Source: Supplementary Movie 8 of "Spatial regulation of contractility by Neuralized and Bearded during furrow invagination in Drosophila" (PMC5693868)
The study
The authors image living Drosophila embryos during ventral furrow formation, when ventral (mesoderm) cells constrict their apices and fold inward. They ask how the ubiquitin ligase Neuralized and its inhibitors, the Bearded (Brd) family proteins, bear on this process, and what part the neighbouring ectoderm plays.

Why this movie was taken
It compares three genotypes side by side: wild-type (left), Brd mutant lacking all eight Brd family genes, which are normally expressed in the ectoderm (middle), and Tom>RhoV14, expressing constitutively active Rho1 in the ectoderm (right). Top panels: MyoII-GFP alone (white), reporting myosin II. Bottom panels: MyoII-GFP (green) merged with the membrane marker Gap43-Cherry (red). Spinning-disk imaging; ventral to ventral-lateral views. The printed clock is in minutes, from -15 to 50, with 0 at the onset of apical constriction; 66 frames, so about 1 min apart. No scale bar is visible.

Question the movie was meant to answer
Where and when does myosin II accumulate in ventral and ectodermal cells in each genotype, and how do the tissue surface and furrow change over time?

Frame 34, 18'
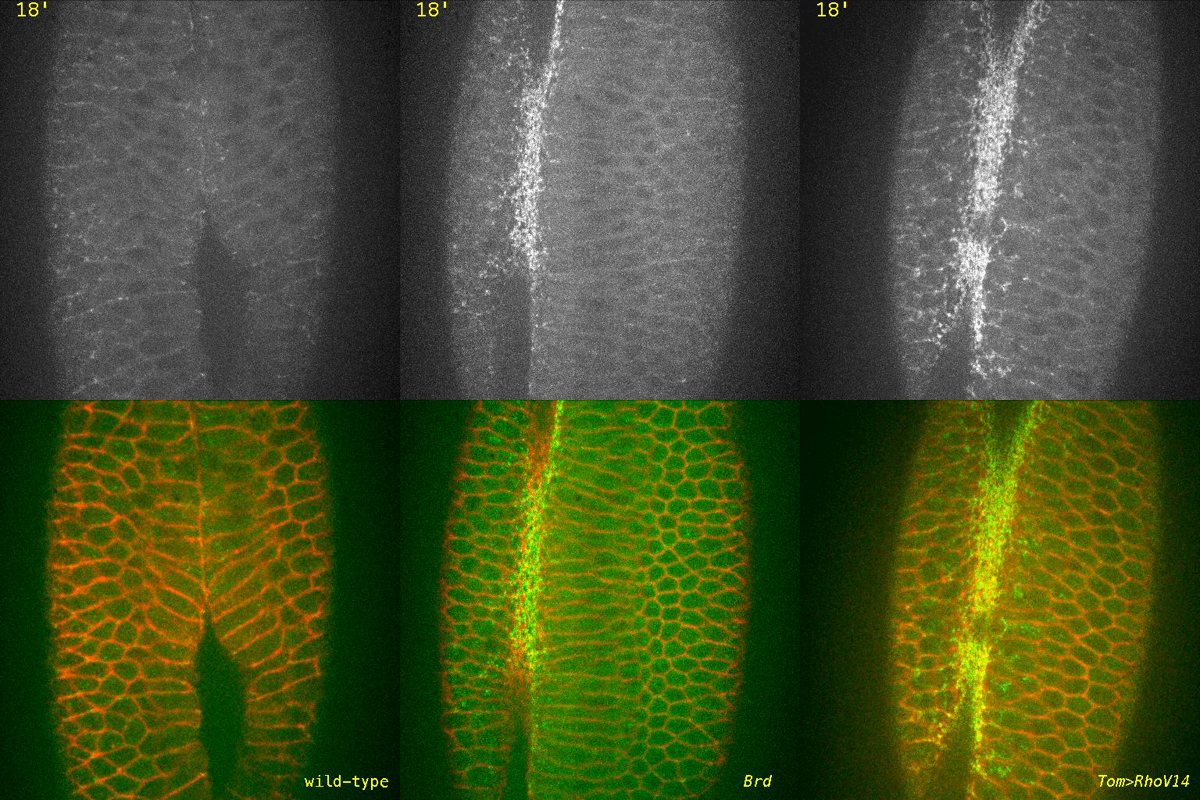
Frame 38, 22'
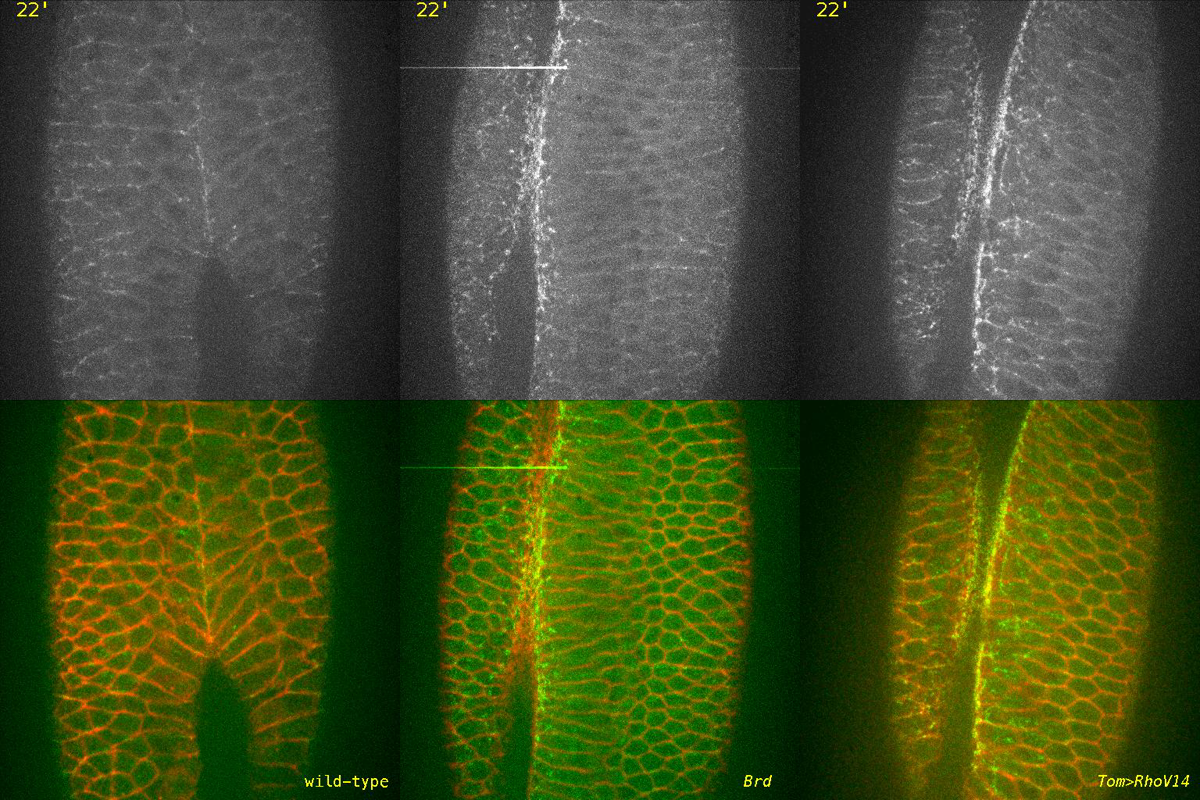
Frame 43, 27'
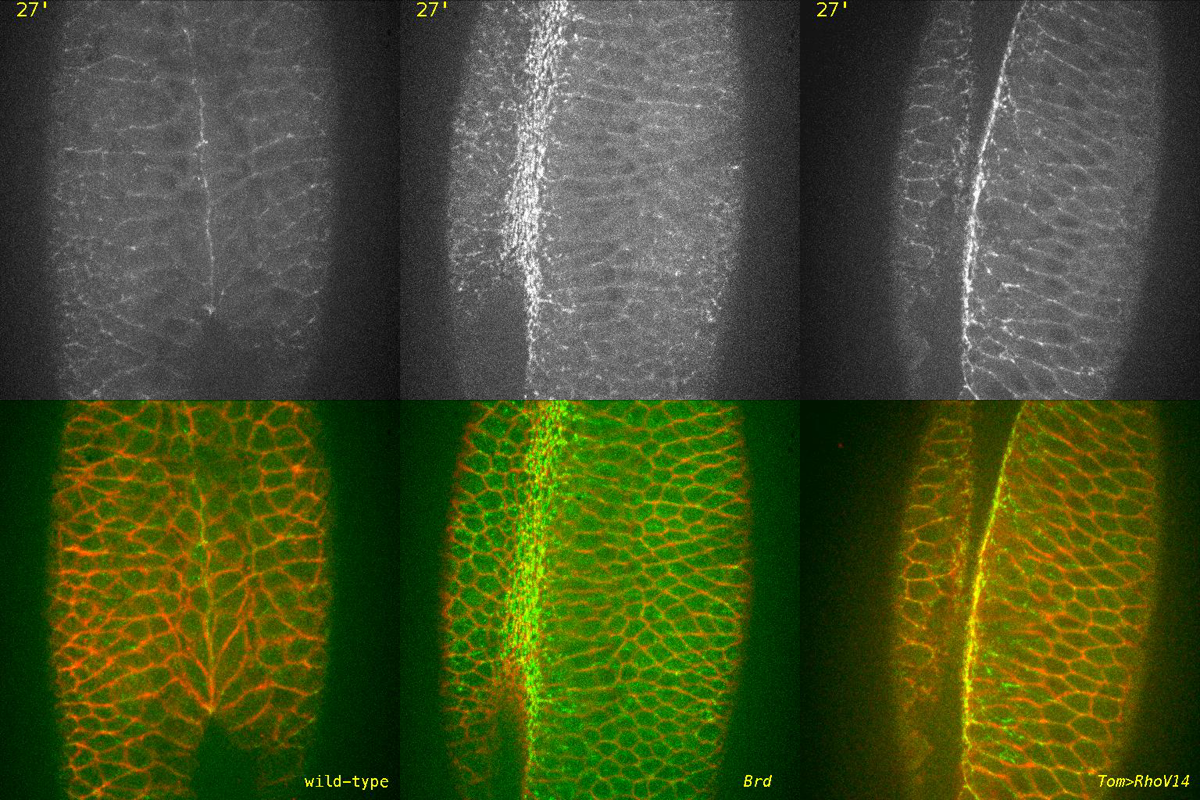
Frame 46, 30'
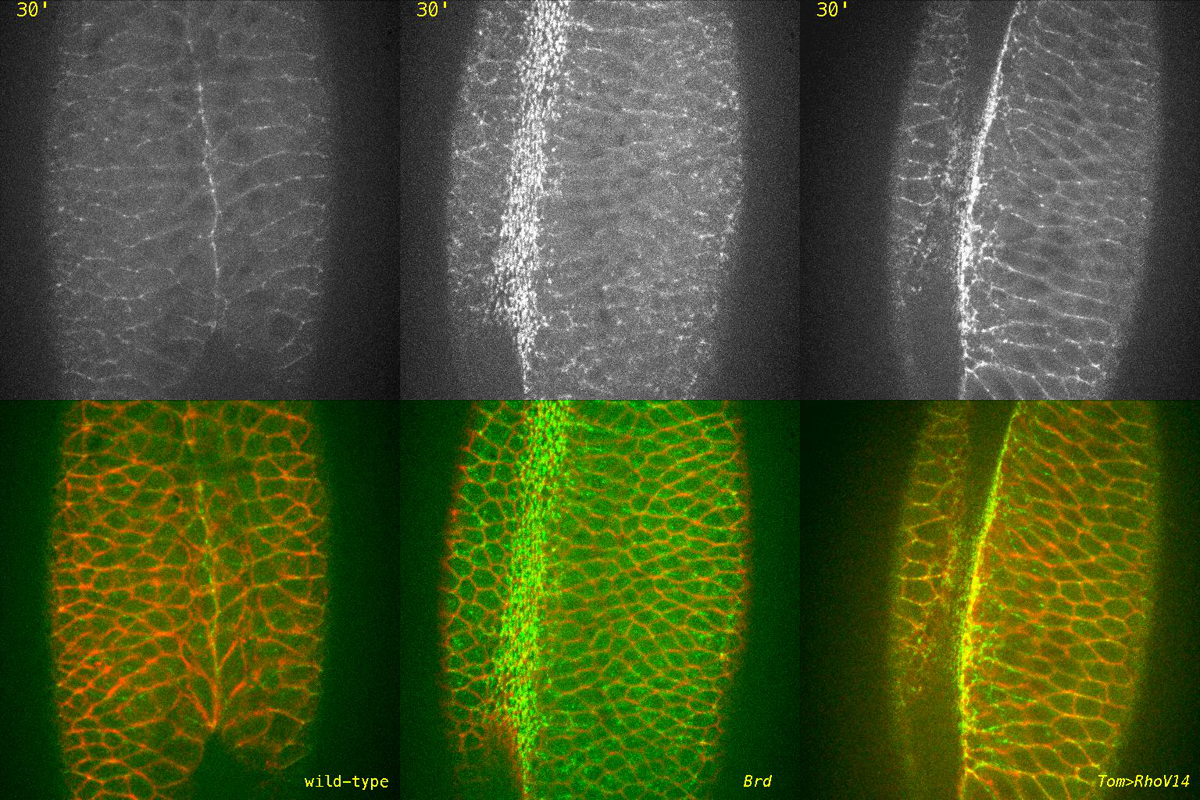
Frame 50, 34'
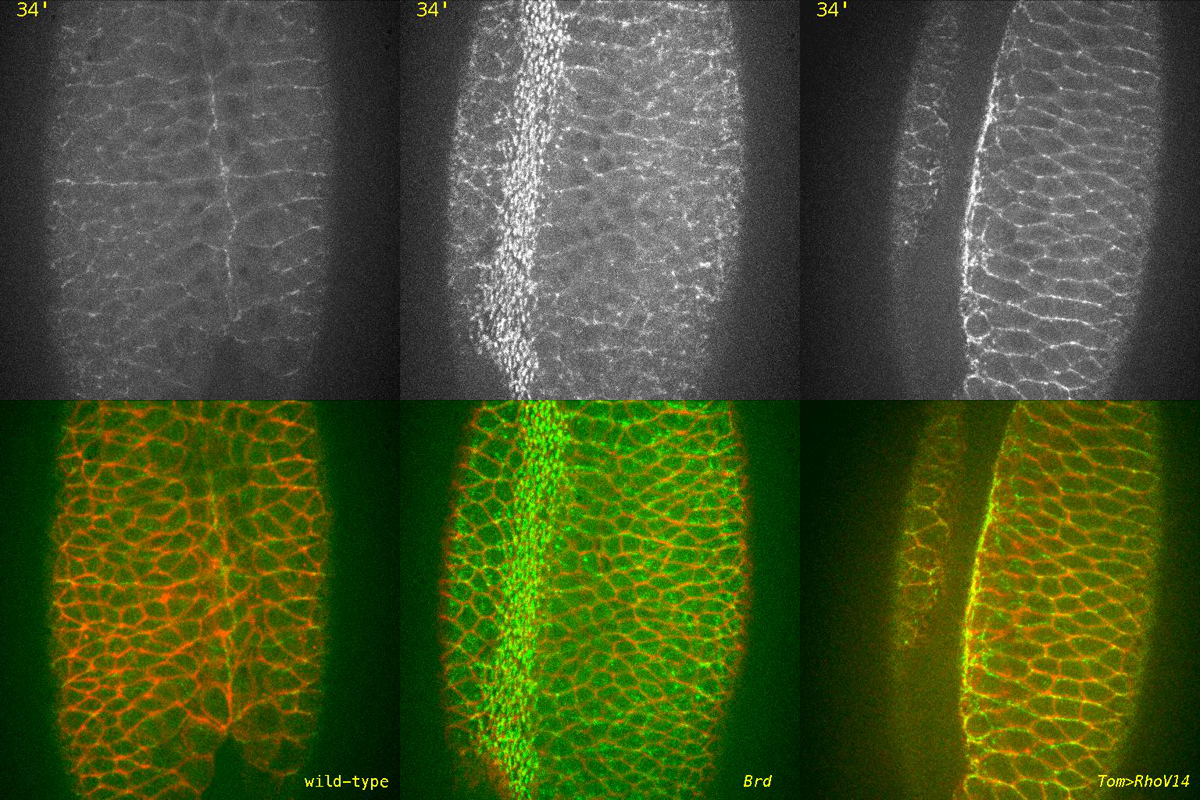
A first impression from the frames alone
Mesodermal myosin coarsens from a dense mesh into separate apical clumps as the fold is lost. Seen: around 12-16' the band is a dense, nearly continuous MyoII-GFP mesh. From 27' it becomes dash-like foci, and by 40-50' it is coarse, bright, well separated clumps on small apices. Inference: the amount of myosin may matter less than its connection between cells. If medial clumps lose their links to junctions or neighbours, each cell can stay contracted while the sheet no longer carries the tension that holds a fold. This is a mesoderm-intrinsic alternative, or addition, to ectodermal resistance. The clumps could instead be a result of unfolding, or mesh that is easier to resolve once the apices face the objective.

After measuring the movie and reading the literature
Myosin gathers into clumps after furrow unfolds
In the one Brd mutant fly embryo that could be measured, the motor protein myosin, first spread as a fine mesh over the inward-folding cells, ends up in separated bright clumps, but mostly after the fold has already reopened and while the cells stay small and packed, so the clumping is probably not why the fold is lost.

When ventral cells of a fly embryo fold inward they carry a myosin meshwork that crosses cell borders. In Brd mutants the fold forms and then reopens. The first reader saw mesodermal myosin turn from mesh to separated clumps and suggested that loss of connection between cells lets the fold go. The decisive tests, a cadherin marker and laser cuts, cannot be run on these movies; only timing and cell shape can.

The change is real in the one Brd embryo that can be measured. The band is a fine mesh at 12-16', fine dashes at 27-32' and separated clumps by 42-50'. Contrast inside the band, which needs no background correction, is 63-67 at 15-16', 60-69 at 27-34' and 97 at 50'. Gaps between foci deepen. Saturation is slight, and reducing late contrast artificially does not restore earlier counts.

Movie 5 proved to be the same embryo, offset by one frame, so its outlines could be used. Foci per cell are 1.6-1.9 from 11' to 33' and 1.39 at 47' (195 foci in 140 cells). This is a modest fall, and other measures do not show one: autocorrelation width is flat, peak density at 48-50' equals that at 12-16', and cells with three or more foci are as rare at 13' as at 47'. There is no rule of one clump per cell. Myosin per cell is flat with a fixed baseline but falls relative to the brightening ectoderm, so constancy is not established.

The order of events is the main result. The authors place unfolding onset near 29-30', and the band is back over most of its length by 30-34'. The rise in contrast and the fall in foci follow. The first reader named coarsening only after unfolding as a refutation. One reservation: background-corrected measures have already shifted by 27', and 18-26' is hidden; but their values then match those at 8-10', before the mesh was densest.

Nor does the tissue look like a sheet that has let go: the band narrows from 49 to 41 pixels, with steady cell shape and no visible tears. The paper places the cause in the ectoderm: Rho there unfolds the furrow and a phosphatase there rescues it. None of this measures tension, and late uncoupling remains open.

The best reading, inferred, is continued condensation in cells that stay constricted. The paper partly says this: its legend notes 'constricted meshworks', Fig. 6e shows them, and Supplementary Fig. 9f plots amount only. Other work shows that ventral myosin architecture follows mechanical constraint. What is left as new is the late timing, in one embryo.

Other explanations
(1) Loss of clump-to-junction or cell-to-cell coupling causes unfolding (first reader): 0.10. Not directly testable here. For: gaps deepen, background-corrected CV and valley depth are already changed at 27', and 18-26' is hidden. Against: absolute contrast and foci per cell at 27-33' are not changed in the direction required; the band narrows (49 px at 28', 41 px at 47') with steady aspect ratio 1.50-1.66 and no visible tear; the paper reports that ectodermal RhoV14 alone unfolds the furrow and ectodermal Mbs rescues it, 3 of 3 with two copies.
(2) Coupling declines late, after unfolding: 0.20. Fits the timing; untested.
(3) Display, focus, viewing angle or background: 0.12. The rising ectoderm signal explains part of the CV and valley change, and viewing angle may explain mesh to dashes. Against, for the late phase: background-free contrast rises, saturation is low, and the contrast simulation does not reproduce earlier counts.
(4) Mitotic rounding: 0.05. Median apices are 83 px2 at 47' with no enlargement, but outlines come from a basal section and 48-50' was not segmented.

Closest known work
Nearest: PMC5693868 (source, opened): same embryo; reports the strong 'constricted meshworks' as the furrow unfolds. Left as new: that separation increases mainly after about 34', i.e. after re-exposure, in one embryo.
PMC5440693 (opened, passages): ventral myosin architecture (AP fibres versus rings) changes with mechanical constraint; same principle, but rings in constricting cells, not late clumps after unfolding.
PMC11006394 (opened, passages): weakened Canoe, a junction-actomyosin linker, can leave mesoderm exposed; supports the coupling idea in general, no Brd and no clump measurement in the passages read.
PMC8896829 (opened for search terms only): cites the source in its references; its abstract says actomyosin is dispensable after a transitional stage of folding.
PMC9081377, PMC11321041: abstracts only, not opened.

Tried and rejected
Interior/border green ratio on the Movie 5 outlines did not differ clearly from shifted-mask nulls (0.96-1.03), and the outlines come from a basal section, so it cannot say whether clumps sit medially or have left junctions. Autocorrelation width: no trend. One clump per cell: rejected. Constant myosin per cell: dropped, because it depends on the baseline. Loss of multi-focus cells: dropped, because 13' equals 47'. Wild-type mesoderm is hidden after about 12', so there is no normal late comparison. Searches for mesodermal myosin clumps, tears and Snail-dependent junction disassembly gave no matching report; the index is limited.

